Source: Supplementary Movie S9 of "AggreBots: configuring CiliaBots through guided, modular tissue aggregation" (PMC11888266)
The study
The authors grow spheroids from human airway basal stem cells (CiliaBot building blocks, CBBs), bring several together in one well while young, and let them differentiate into larger ciliated tissues (AggreBots). CBBs come from non-diseased donors (ND) or from a donor with primary ciliary dyskinesia (PCD) carrying CCDC39 mutations, which are associated with immotile cilia.

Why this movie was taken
To view surface cilia on a mature hybrid AggreBot made from one ND CBB and two PCD CBBs. It was embedded in collagen type I gel to limit whole-tissue movement. Single greyscale panel, apparently transmitted light, with no fluorescent marker; EVOS M7000, 40X objective, recorded at 30 frames per second. The file has 467 frames; no clock is printed, and playback speed and whether the file was stabilised are not stated. Scale bar 75 µm. Nothing in the frame marks which region came from which CBB, and the second body cut off at the right edge is not identified.

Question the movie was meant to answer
Is there cilia beating on the outer surface of this AggreBot, and if so, where and over how much of its outline?

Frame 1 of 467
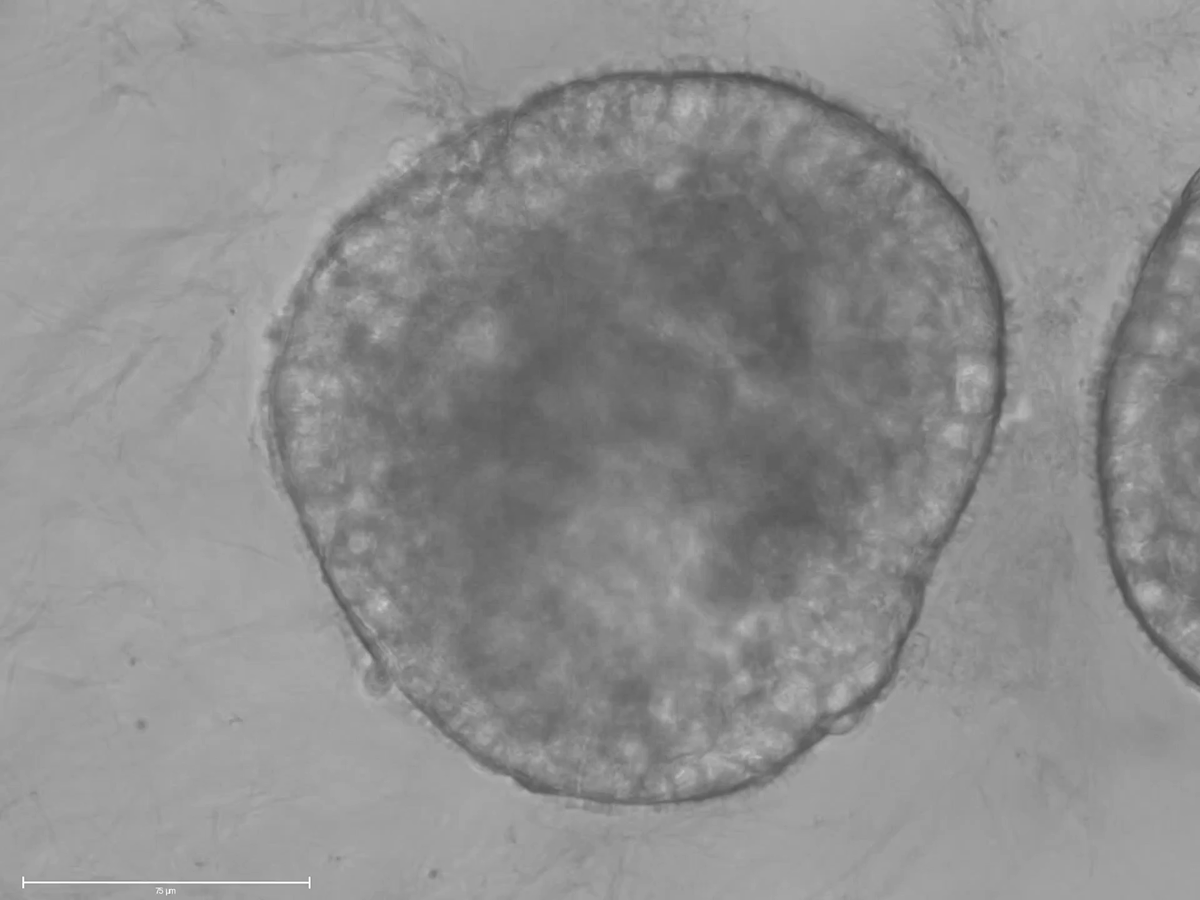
This AggreBot is an airway epithelium turned apical side out: multiciliated cells, differentiated from basal stem cells, face the surrounding collagen and carry their cilia on the outer surface. In a healthy cilium, dynein arms slide the axoneme's microtubule doublets against each other, and restraining links turn that sliding into bending, normally at several to over ten beats per second. CCDC39, with CCDC40, forms the ruler that sets the spacing of inner dynein arms and nexin links along the doublets. Cells lacking it generally still grow cilia, but these are stiff or immotile. In this fusion of one ND and two PCD CBBs, active cilia might therefore be confined to part of the outline, and the movie tests that.

The tissue is now a single compact body about 190 µm across, its paler epithelial rim surrounding a dense, light-blocking core. Short projections a few micrometres long, probably cilia, fringe the rim, most clearly along the top and the side facing the neighbouring body. Shallow indentations at the upper left and lower right could be old fusion seams, but nothing identifies the donors. One still frame shows projections, not whether they beat; immotile PCD cilia could look the same.

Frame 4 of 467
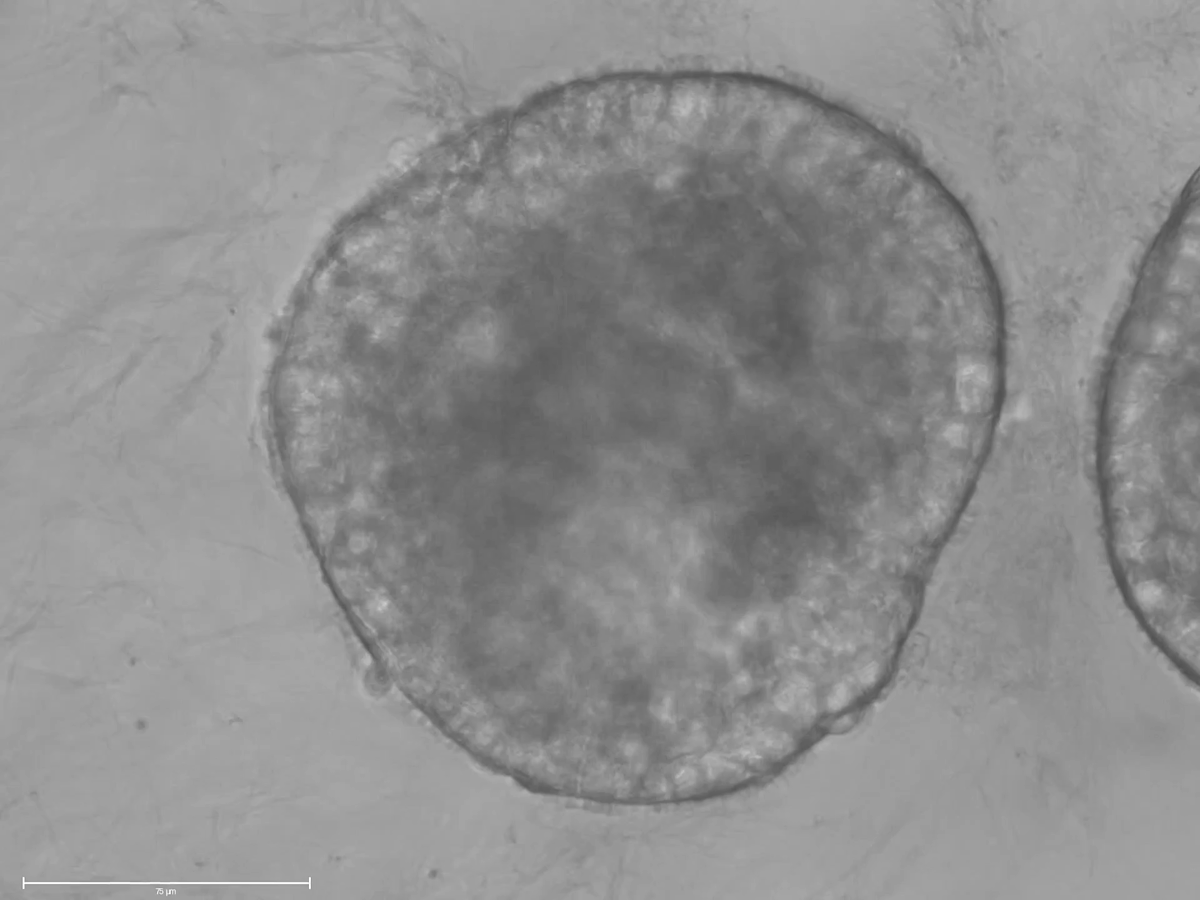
Cilia are beating along a long stretch of this AggreBot's surface, from its crown, over the shoulder beside the neighbouring body and down the flank that faces it. Within three frame steps, about 0.1 s if playback matches recording, a tuft on the shoulder becomes less distinct while another nearer the crown lifts into a rounded clump; hooked tufts on the crown and projections on the facing flank also change posture. The cells beneath hold their places, so the cilia are moving relative to their own cells. Growth or crawling could not reshape a fringe this quickly; dynein-driven bending is the likeliest cause, although flow from active neighbours could push some cilia.

The active stretch is about 180 µm long, close to three tenths of the outline. Around the rest of the rim, short projections along the lower margin keep the same outline, which is what immotile cilia or microvilli would do, though 0.1 s is too short to exclude slow beating. Less than half a beat is probably seen, so no frequency follows, and donor origin is not marked.

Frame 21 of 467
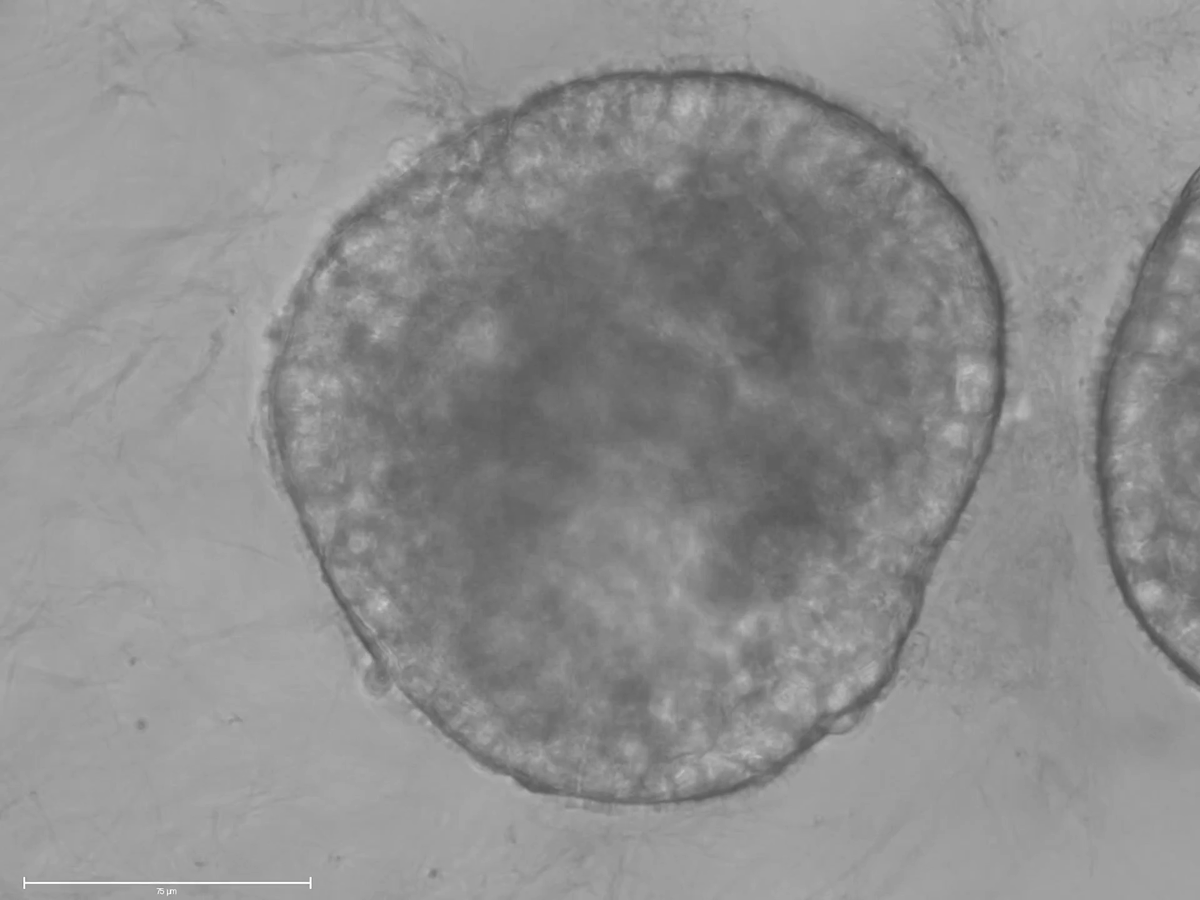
Cilia across the whole active stretch keep beating through this interval, about 0.6 s at 30 frames per second, which makes a single passive displacement unlikely. On the shoulder the tuft opens and gathers into a rounded clump and opens again over a stationary cell layer; the crown and the facing flank change from frame to frame almost as much. The motion is rhythmic at about 4 beats per second, so just over two beats are seen. That rhythm fits dynein-driven bending of cilia held by their basal bodies.

Specks and fibres in the nearby collagen keep their places, so drift of the tissue is not responsible. The lower part of the facing flank also beats, somewhat more slowly, and activity ends abruptly just below it, short of the indentation there. The margins away from the neighbour show no rhythmic motion.

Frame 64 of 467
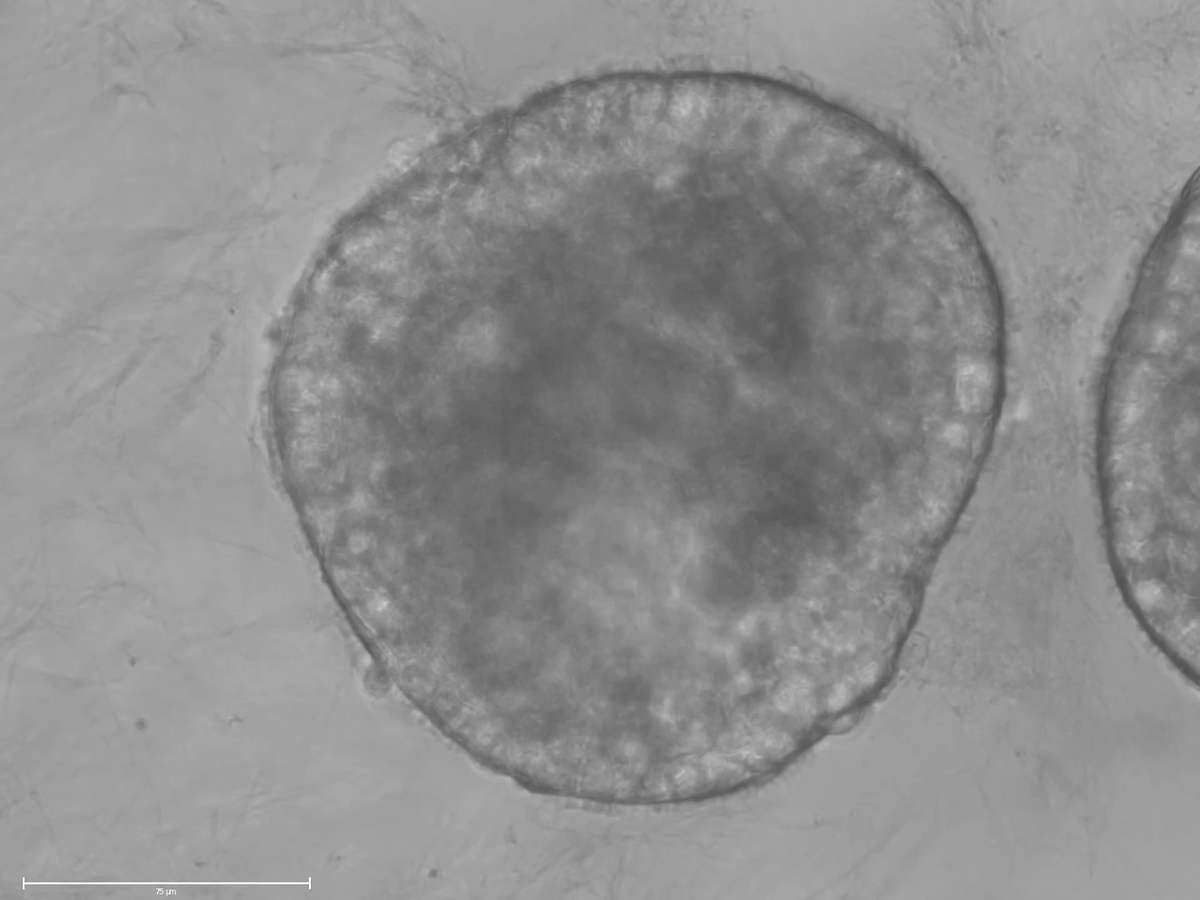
Cilia from the crown to the lower facing flank are still beating about 2 s into the recording at 30 frames per second, so this is sustained activity, presumably fuelled by a steady ATP supply to the dyneins, and not a brief twitch. Crown, shoulder and upper facing flank all run near 4 beats per second, about six beats in this interval; the lowest active patch is slower, near 3.5. Such similar rates suggest cells in one physiological state, each beating at its own pace. Healthy human nasal spheroids averaged about 9 beats per second at room temperature (PMC5364668), so these are slow, perhaps loaded by the gel.

The active stretch is interrupted by a quieter gap of several micrometres between crown and shoulder, about one cell wide, probably a non-ciliated cell. The neighbouring body's facing rim also beats along much of its visible length. Material in the gap stays in place, so the movie shows no net flow there.

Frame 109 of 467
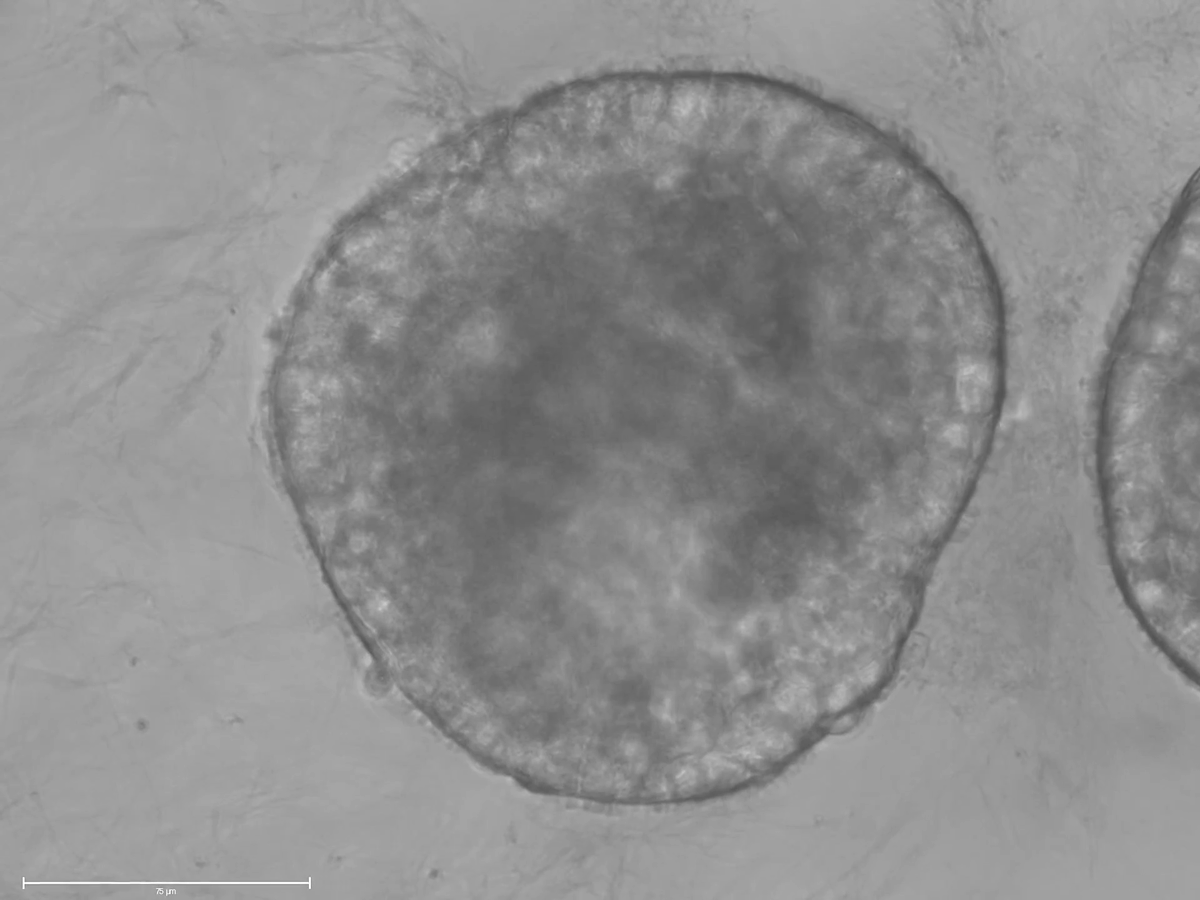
Cilia keep beating at about 4 beats per second to 3.6 s, timed at 30 frames per second, over the same stretch from crown to lower facing flank, with no sign of fading. On the shoulder the tufts alternate between gathered clumps and separate projections while the cells below stay in register. The stretch has neither grown nor shrunk.

The body neither turns nor shifts relative to the collagen fibres despite this activity, as expected if the gel holds the tissue against ciliary thrust. The cilia still swing, so they probably have a thin fluid layer or soft, porous gel around them; the motion reaches about 4 µm from the rim. The margins away from the neighbour stay quiet. Immotile PCD-derived cilia, sparse ciliation or local gel restraint could explain that, but the sharp edges of the active stretch suit a boundary between cell populations better than gradual loss of focus.

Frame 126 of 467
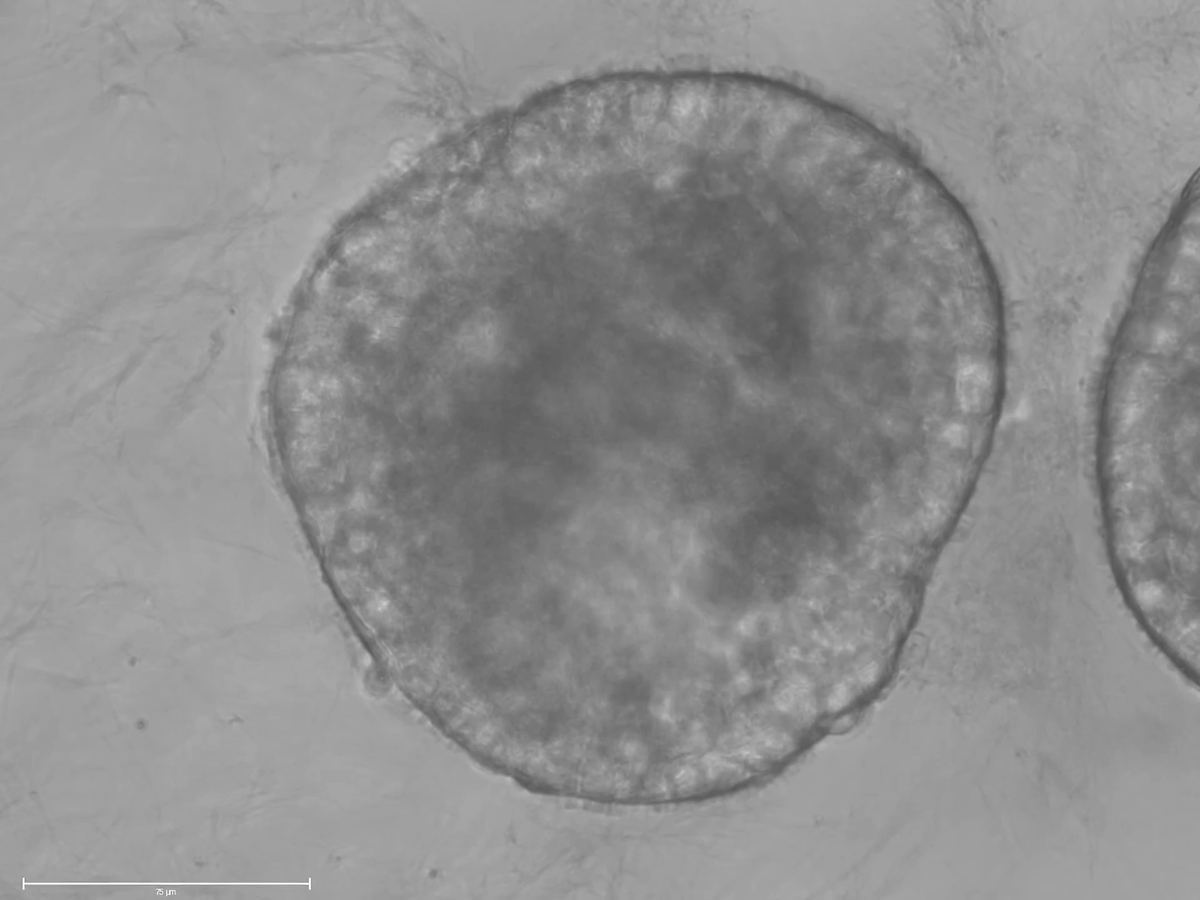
Cilia on the crown, shoulder and facing flank pass through about two beats in this 0.6 s interval, timed at 30 frames per second. On the shoulder, the tuft goes between a rounded clump and separate projections and returns to much the same place, as expected of cilia anchored by their basal bodies and bent repeatedly by dynein at about 4 beats per second. The short projections on the flank facing the neighbour change posture from one frame to the next about as much as the shoulder's do, so that flank belongs to the active surface.

In other work, CCDC39-deficient cilia beat stiffly, rapidly and with low amplitude (PMC11274998). The wide, slow swings here do not resemble that pattern, which favours cilia from non-diseased cells without proving it. The margins away from the neighbour show neither wide swings nor visible flicker, although a very small flicker could be lost in the compressed video. The active stretch has neither grown nor shrunk.

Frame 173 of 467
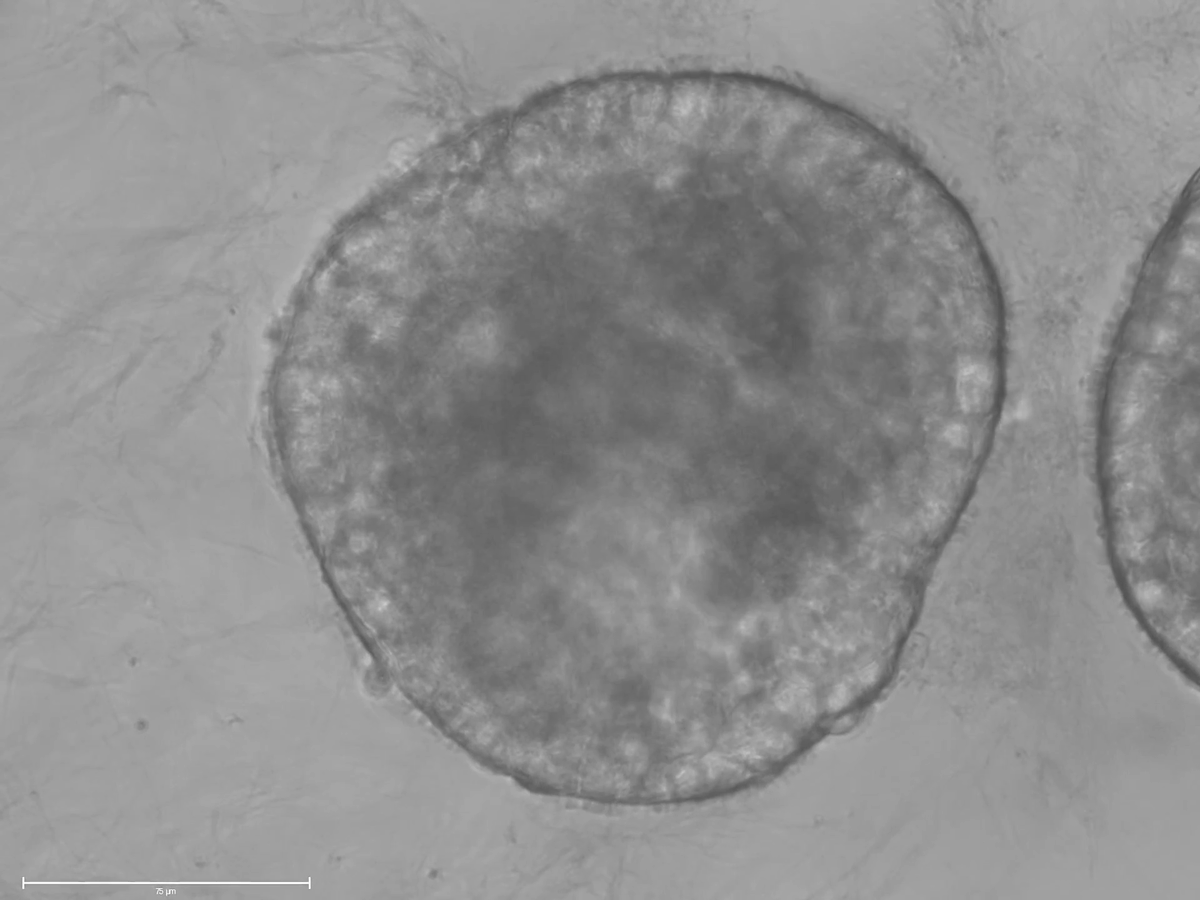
Cilia keep beating at about 4 beats per second to about 5.7 s, roughly six beats in this interval, timed at 30 frames per second. Along the crown and shoulder the beat is partly coordinated: the phase travels along the rim more often toward the neighbour's side than away from it. The local shift covers only a few micrometres, about a cilium's length, before neighbouring cilia fall out of step. That may be a short, broken metachronal wave, in which each cilium is pushed slightly late by fluid moved by the next; sideways swings of single cilia could contribute. A young or randomly oriented epithelium would often show such patchy order.

The facing flank beats as fast but shows no preferred direction along most of its length, so its cells may be oriented differently. The neighbouring body's facing rim beats too, at 3 to 4 per second. The margins away from the neighbour stay still, with the same edges to the active stretch.

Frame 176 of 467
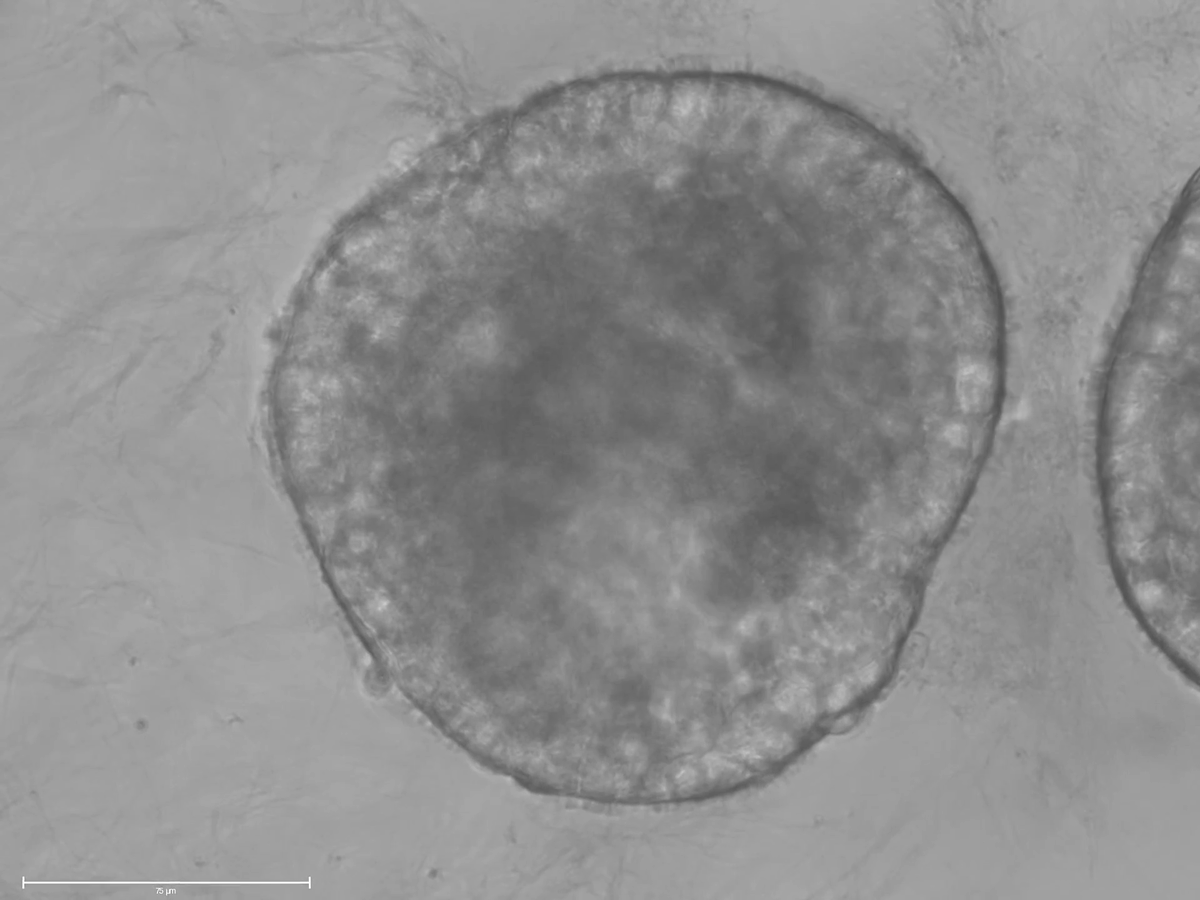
Cilia pass through less than half a beat in this interval, about 0.1 s at 30 frames per second. On the shoulder, the tuft stands loosely divided, lies lower and less distinct over the next frames, and is denser again by frame 176, while a second tuft lower down disappears against the rim. The cells beneath do not shift, so the motion belongs to the cilia and probably reflects dynein bending many axonemes on one or a few cells together.

The crown and the facing flank change as much within the same 0.1 s. The lowest active patch, on the facing flank, stands as a group of parallel projections that shift only slightly, in keeping with its slower rhythm. Neighbouring patches are at different points of the beat, so the surface is not beating as one. The margins away from the neighbour show no motion, although 0.1 s alone could not exclude a slow beat there.

